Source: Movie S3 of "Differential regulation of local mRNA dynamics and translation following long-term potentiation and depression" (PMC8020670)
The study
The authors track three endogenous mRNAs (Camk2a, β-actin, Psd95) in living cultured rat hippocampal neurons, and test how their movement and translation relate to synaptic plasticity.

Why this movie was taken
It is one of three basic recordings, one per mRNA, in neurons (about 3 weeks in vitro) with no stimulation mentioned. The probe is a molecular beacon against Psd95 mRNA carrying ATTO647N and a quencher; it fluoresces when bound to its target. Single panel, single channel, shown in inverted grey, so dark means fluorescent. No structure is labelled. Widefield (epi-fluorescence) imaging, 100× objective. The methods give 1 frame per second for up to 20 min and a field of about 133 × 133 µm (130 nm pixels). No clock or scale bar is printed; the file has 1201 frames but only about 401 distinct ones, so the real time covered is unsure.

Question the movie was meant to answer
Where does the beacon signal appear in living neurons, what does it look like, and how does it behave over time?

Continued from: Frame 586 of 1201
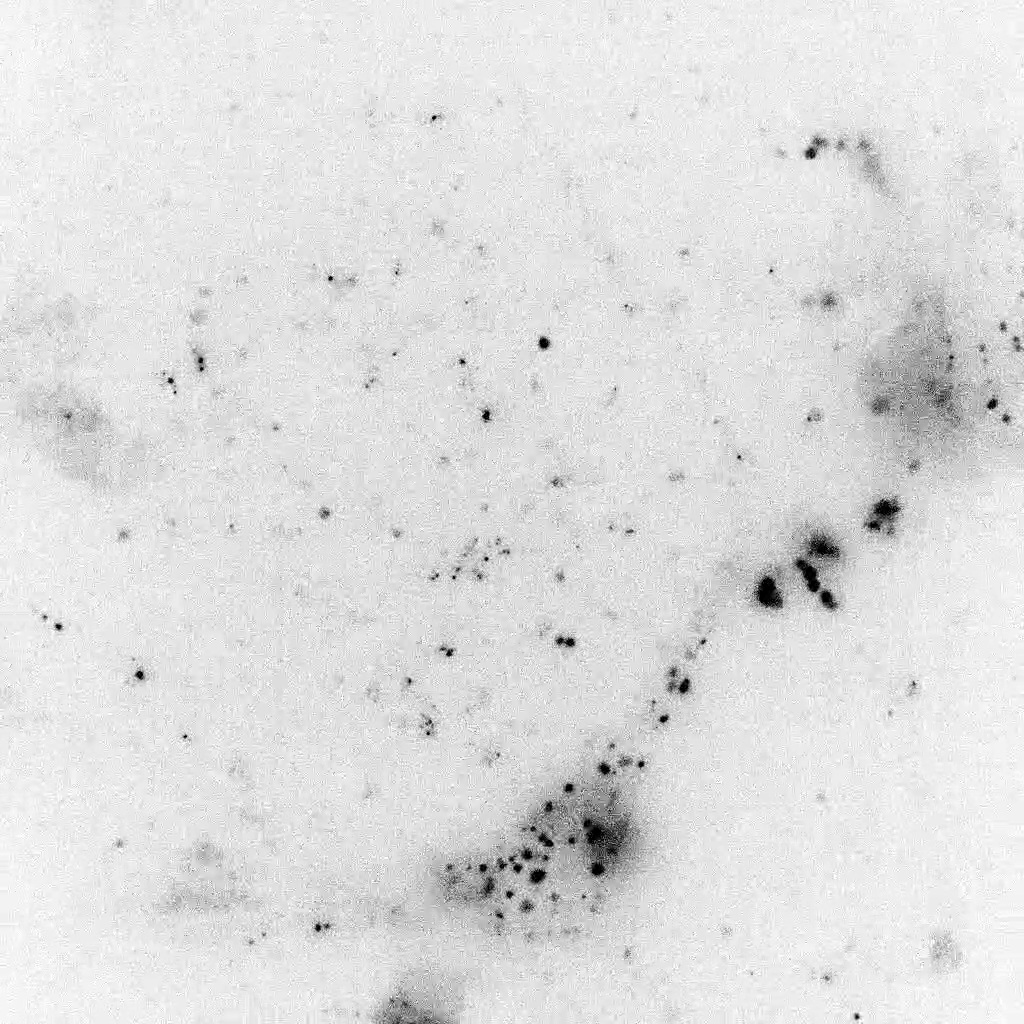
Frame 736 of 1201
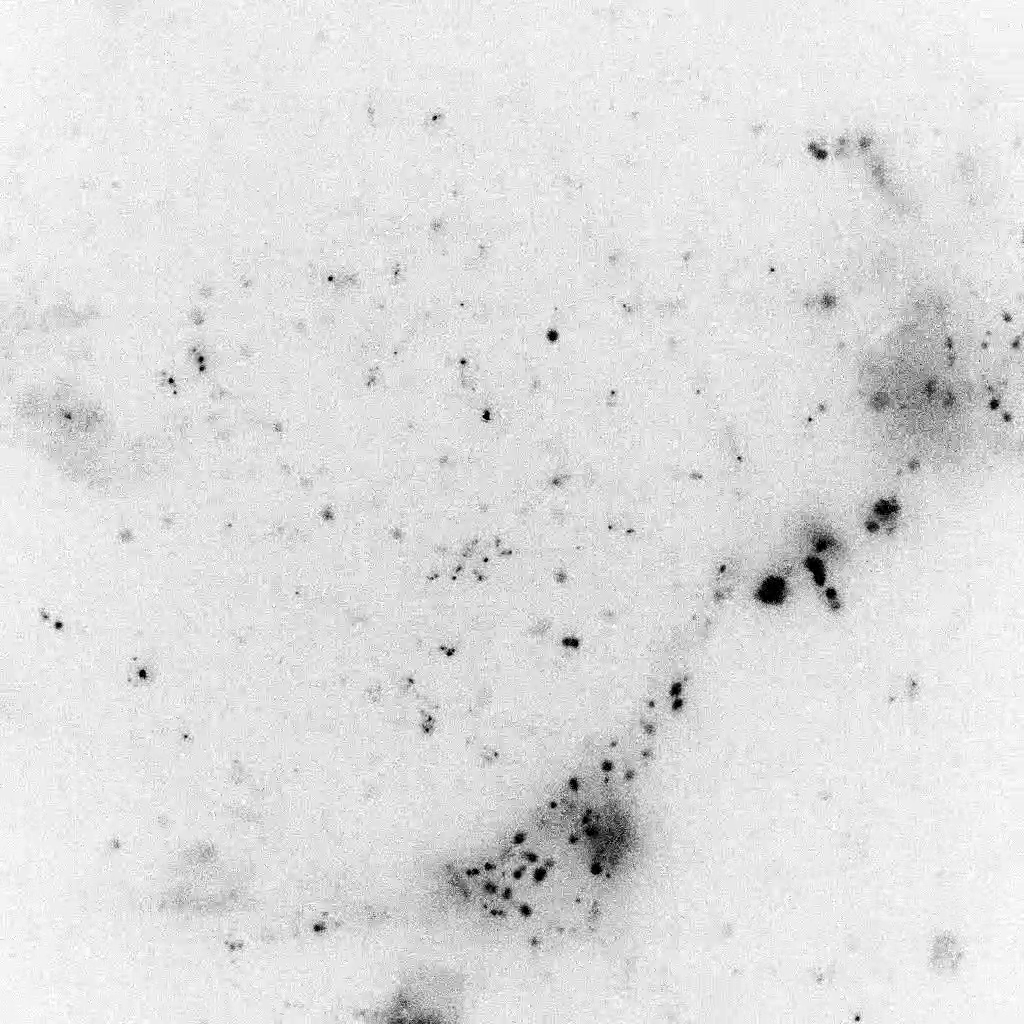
The neuron now sends one small particle fast and far along its dendrite, then calls much of that gain back. The outer of the two spots beside the dense body moves away early and partly returns; if it is the same body, it then runs about 13 µm outward within about a dozen frames, reaching the edge of the innermost clump. It falls back about 7 µm at once, advances again in steps, and ends about 12 µm beyond where the run began and about 6 µm short of the clump. Such quick, reversing, dendrite-aligned motion probably reflects motors on microtubules, although a relay of different particles could look similar.

The dense body is not fixed either. Its touching pair comes apart, and the outer member travels about 5 µm outward and returns, while the main body eases about 2 µm somaward to meet a particle that has moved about 2 µm outward. The group ends as a touching pair, so this may be a place where cargoes pause or crowd, but that does not show synaptic capture. A large punctum at the dendrite base stays almost still.

Away from this dendrite, an isolated scattered punctum shifts about 1.6 µm late while its neighbours do not, so it too is not simply stuck. The innermost clump rounds up without dispersing, and somatic puncta regroup. Cargo identity remains unresolved.

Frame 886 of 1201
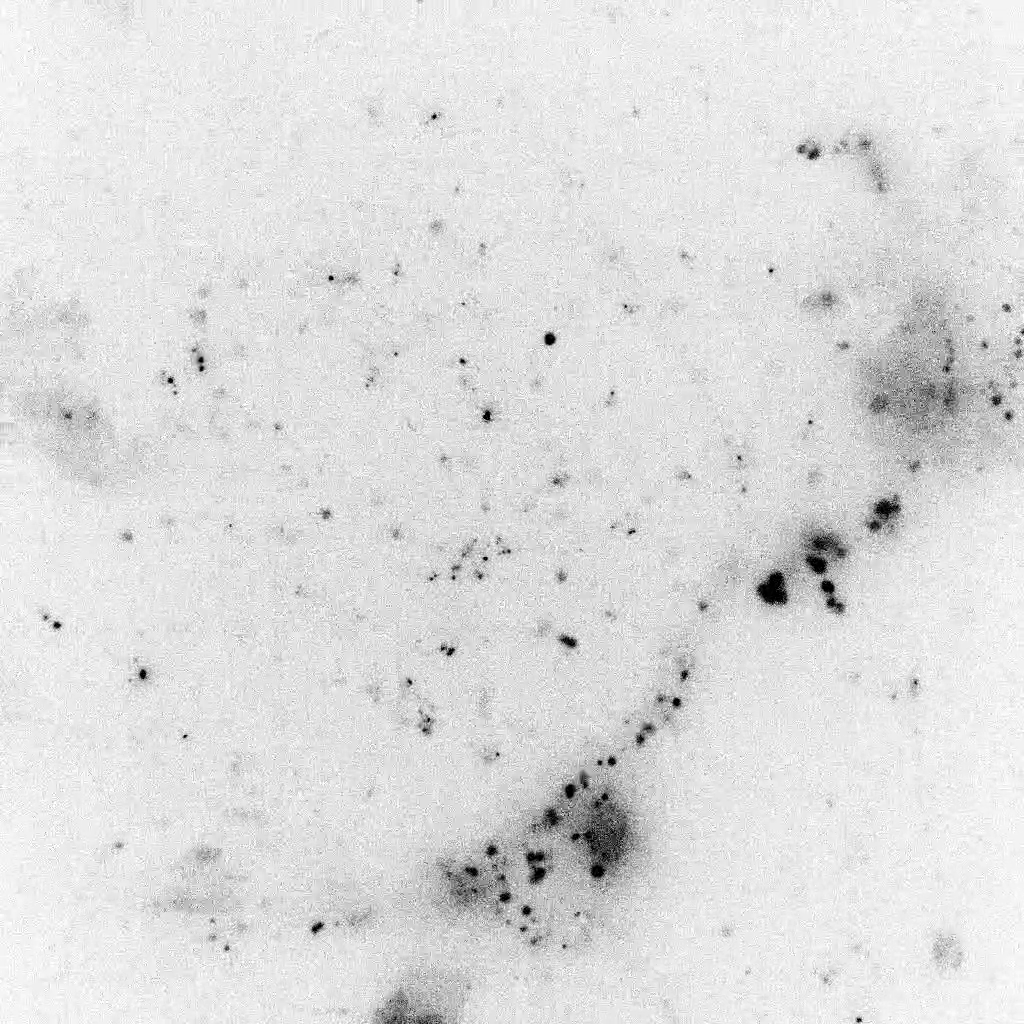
The neuron keeps two nearly fixed bodies on its proximal dendrite while cargo between and beyond them is redistributed. The dense body partway along mostly stays within about half a micrometre, and the large punctum at the dendrite base within about 1 µm. The touching pair at the dense body comes apart early, and one partner runs roughly 8 µm toward the soma, so their contact was not stable fusion. It joins particles there, and some of that material soon moves back outward. A compact group then gathers 5-6 µm somaward of the dense body, possibly including the departed partner. Late on, another particle moves outward to about 3.7 µm beyond the dense body. Farther out, small particles come and go, and by the end the earlier outermost position is empty, with one faint particle roughly 5 µm nearer the soma. The earlier outward gain was therefore not clearly retained. Intermittent motors plus tethering remain the likeliest explanation.

The middle dendritic clump forms a continuous chain, then resolves into separate bodies, while the innermost becomes lobed. Both look increasingly composite, as clustered granules or endolysosomes would. Somatic puncta regroup widely, but one beside the persistent haze stays fixed. Most scattered puncta hold position.

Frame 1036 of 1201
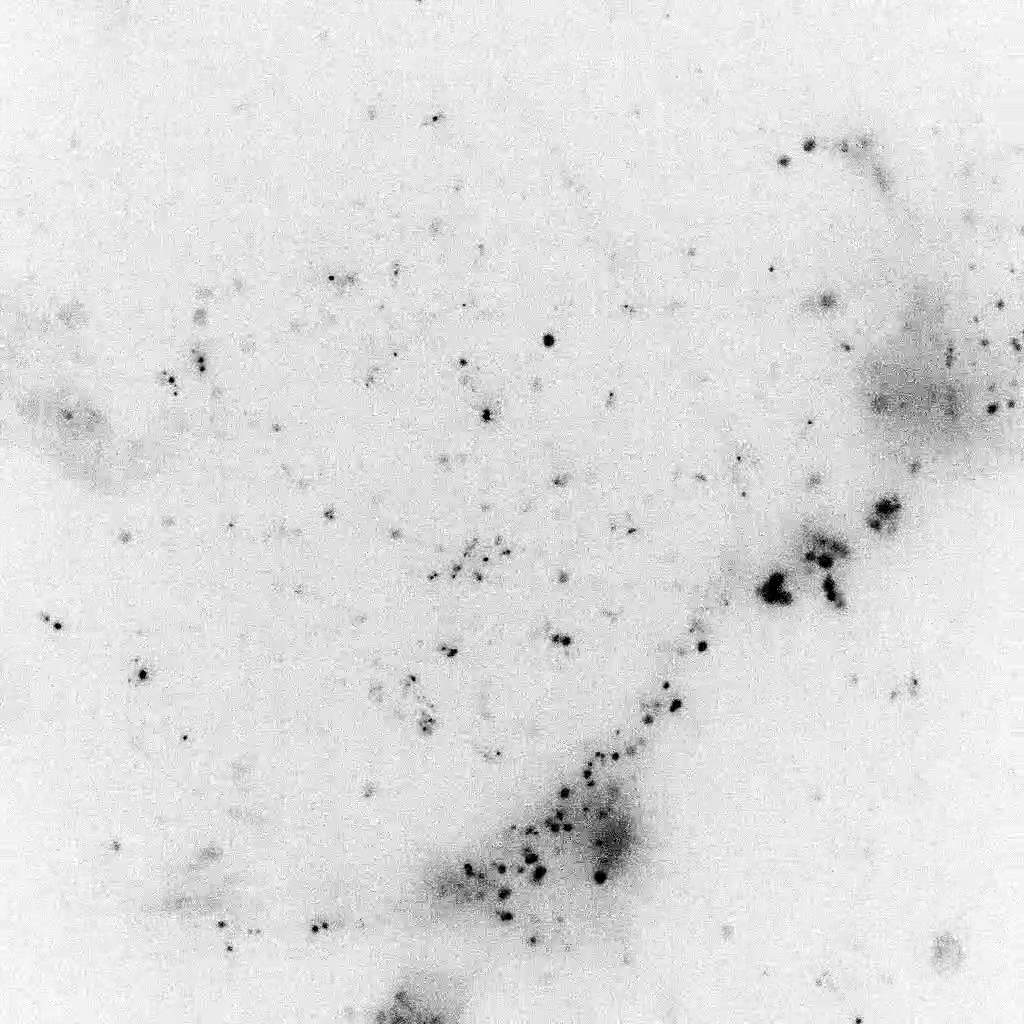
The neuron now appears to deliver one particle farther along its dendrite and hold it there. The body that had stopped just under 4 µm beyond the dense body advances about 4 µm, most of it early, then stays close to its new position for the rest of the interval, so here an outward gain is retained. A fast move followed by a long stop probably means a motor run ending in tethering, though the beacon cannot show whether a synapse lies there. A fainter particle farther out ends roughly 2.5 µm nearer the soma, so traffic remains bidirectional.

The dense body slips its anchor midway: it moves about 3 µm toward the soma, into a crowd of small particles including one that has come out from the dendrite base, and then returns to its old place as the crowd loosens. This return favours a flexible tether or balanced motors over a rigid anchor, and a transient gathering over fusion. The compact somaward group disperses.

In the neurite near the second cell, a touching pair separates, closes up and ends about 4 µm apart, so shuttling is not confined to one dendrite. The middle clump's separate lower bodies merge into one elongated outline. Somatic puncta regroup, while the one beside the haze stays fixed. Endolysosomal cargo remains possible.

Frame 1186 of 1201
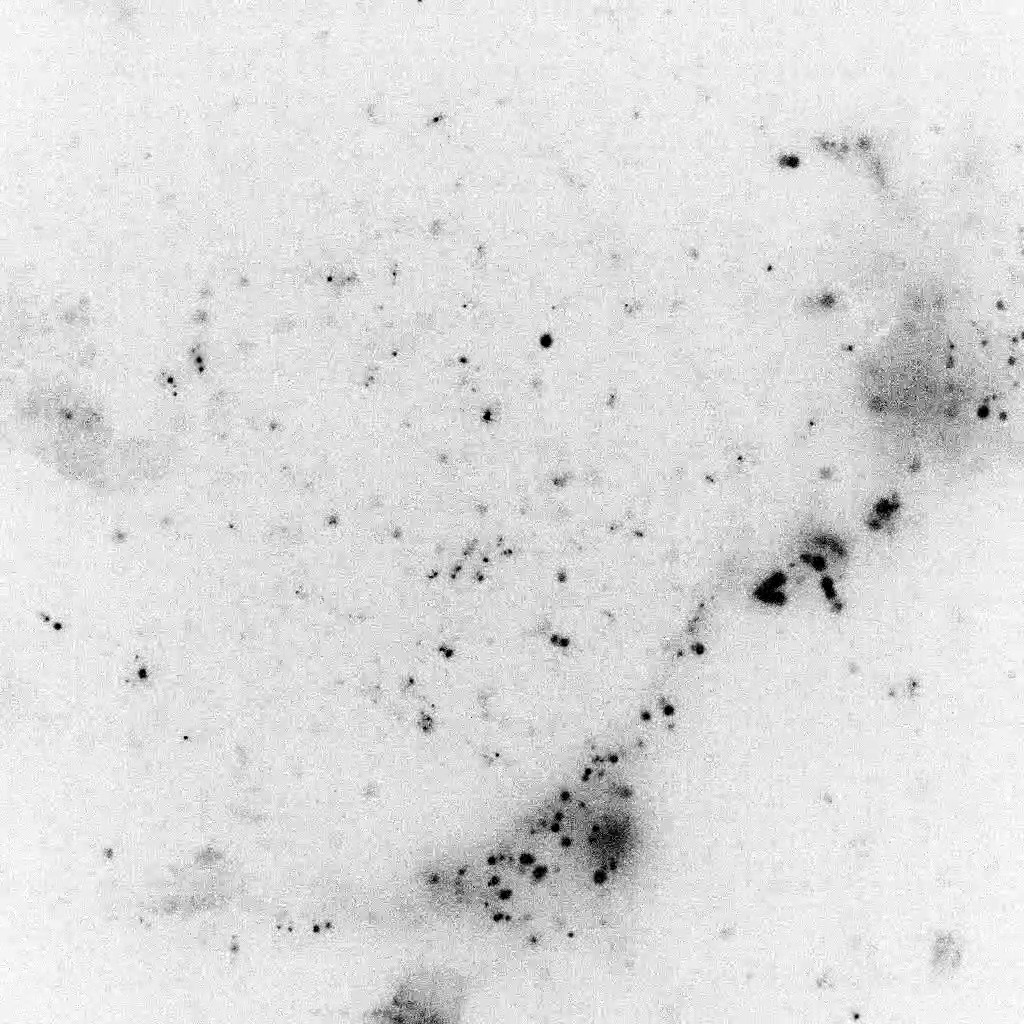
The neuron keeps the delivered particle where it stopped and sends a second, smaller one out to join it. The body that ran outward in the last interval stays mostly within about half a micrometre, which strengthens the case for a run ending in tethering. At the very start, the small outer companion of the dense body runs about 4.5 µm outward within about ten frames, stops just short of the delivered particle, lingers, then briefly touches it before small particles spread out there again. Two cargoes stopping at one place suggests a favoured stopping point, or chance crowding in a narrow dendrite. By the end a faint row extends from it towards the large clumps. The dense body wavers by 1-2 µm with little net travel.

In the neurite near the second cell, the pair that was about 4 µm apart closes up early and stays touching. Its members have met and parted before, so this need not be fusion. The middle clump's elongated lower part resolves into linked bodies, so its earlier merging was probably overlap or clustering.

Somatic puncta regroup, while the one beside the haze remains fixed. Across the recording, local bidirectional movement with long stops dominates over net export, but the beacon alone cannot tell Psd95 mRNPs from endolysosomes.

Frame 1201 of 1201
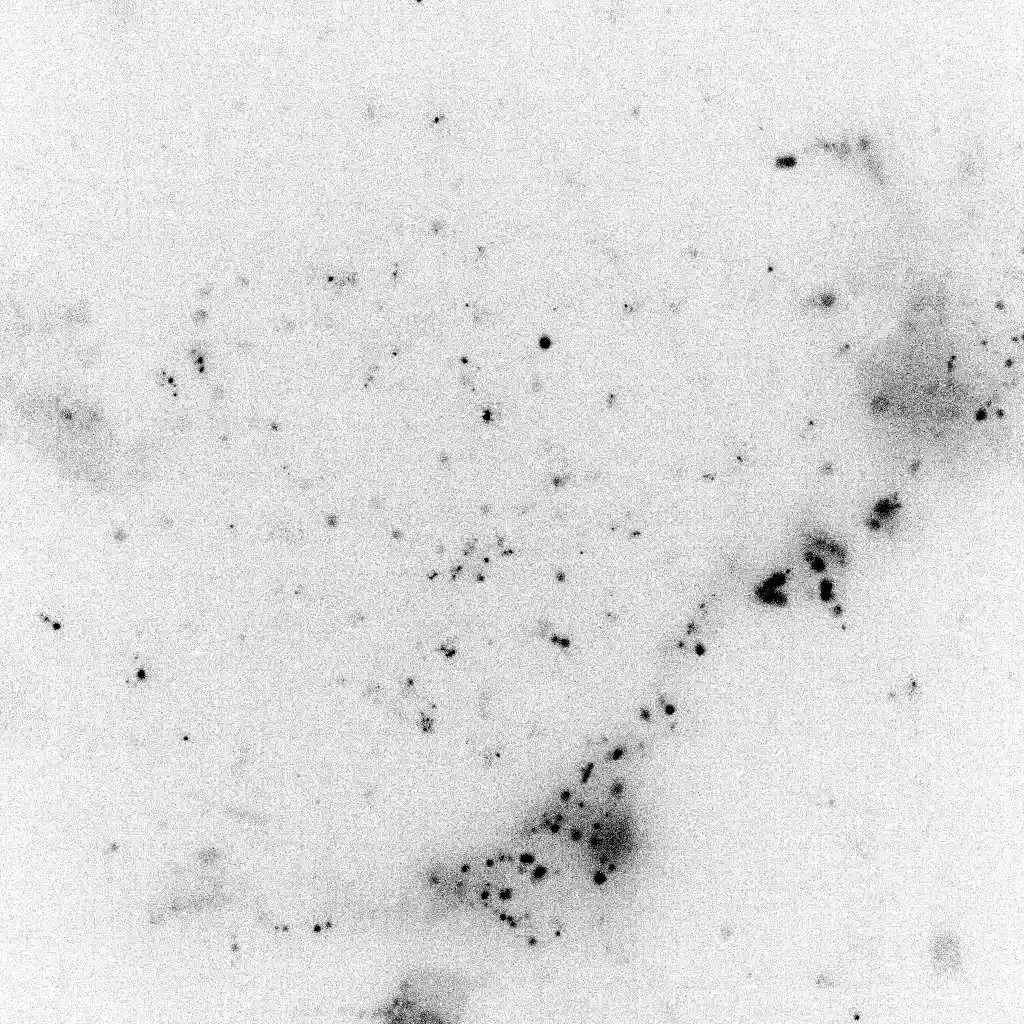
The neuron ends the recording with its two main dendritic bodies still anchored while smaller particles beside them keep shuffling. The delivered particle and the dense body stay within about half a micrometre, and the dense body's somaward neighbour hardly moves. Beyond the delivered particle, the faint row resolves into a few small bodies whose spacing keeps changing, again without clear net export.

At the dendrite base, neighbouring puncta close up into a short rod lying along the dendrite, probably overlapping or loosely docked particles. In the soma, one punctum drifts nearly 2 µm towards the haze, while another seems to shift about 2 µm around a stationary neighbour. Brief motor engagement or confined diffusion could produce either move.

The middle clump's lower part separates into a large body, a smaller one and a faint outer speck, strengthening the composite reading. The pair near the second cell stays touching. Cargo identity, mRNPs or endolysosomes, remains unresolved, and local translation is not tested here.

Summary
Neurons keep Psd95 mRNA in the soma and carry some of it, packaged with proteins, into dendrites, where other work shows it can be translated near synapses. Real time is uncertain, so I give frames. At frame 1 the beacon signal lay in somatic puncta, a diffuse haze, a line of dendritic puncta and larger dendritic clumps. Between 64 and 214 a large particle probably moved about 12 µm out from the soma edge, with reversals, and then held until 364. It shifted outward again to form a dense body with another particle by 514. Between 643 and 655 one small particle probably ran 13 µm outward, then fell back about 7 µm and advanced again; this reach was not clearly kept at 886. Another ran about 8 µm somaward between 748 and 763. After 886 one particle advanced about 4 µm and held to 1201, and a second ran 4.5 µm to join it near 1045. The dense body nearer the soma was only loosely anchored: it shifted 2 µm somaward by 736, and moved 3 µm and back between 949 and 997. Touching pairs repeatedly separated, favouring loose association over fusion. Motor runs alternating with tethering probably explain this; other tracked neuronal mRNPs also alternate runs with static periods [PMC5783941]. The result is local redistribution without clear net export.

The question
The movie answers it partly. Signal location and appearance are clear in frame 1 and persist to 1201: discrete puncta in probable somata and dendrites, haze, micrometre-scale clumps, and sparse puncta whose neurites are unseen. Behaviour is fairly clear: most dendritic bodies pause or stay confined, some move from several to more than ten micrometres in either direction (frames 64-214, 643-661, 748-763, 1036-1045), and most scattered puncta hold position. Individual paths are less certain where puncta crowd. The study's recording with a GFP beacon, presumably a control without target, also shows haze, clumps and still puncta, so those alone do not mark Psd95 mRNA. Only about 3-5% of its spots had moved or vanished after 60 frames, against about 24% here. This hints that the mobile puncta depend on the target, but dye, cells and focus differ. The movie still cannot establish that each spot is Psd95 mRNA, because endolysosomes holding trapped or degraded beacon could move alike. It shows no synapses, translation or plasticity, and its uncertain timing prevents reliable speeds.

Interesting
1. The somatic haze keeps a nearly steady level while the puncta lying over it come and go: prominent ones thin out between about 514 and 1036, then reappear by 1186. The haze may be the nucleus, where opened or degraded beacons are known to give false signal [PMC5431543], with perinuclear particles passing over it. Low to moderate confidence; focus could contribute. Test with a nuclear dye, z-stacks and a scrambled beacon.

2. The large dendritic clumps repeatedly resolve into several bodies (frames 583, 886, 1201) yet stay in place. They could be granule clusters or a degradative depot, and similar clumps with the GFP beacon favour the depot or autofluorescence. Composite structure: fairly confident; identity: low. Test with live LAMP1 or LysoTracker, then fixed-cell Psd95 smFISH and RNA-binding protein staining.

3. Near the second cell, a pair of particles ends about 4 µm farther along its neurite at 1201 than at 583, after earlier separations and reunions. They may share a track or be loosely tethered. Moderate confidence in the displacement, low in co-transport. Test with faster, timestamped two-colour tracking and nocodazole.

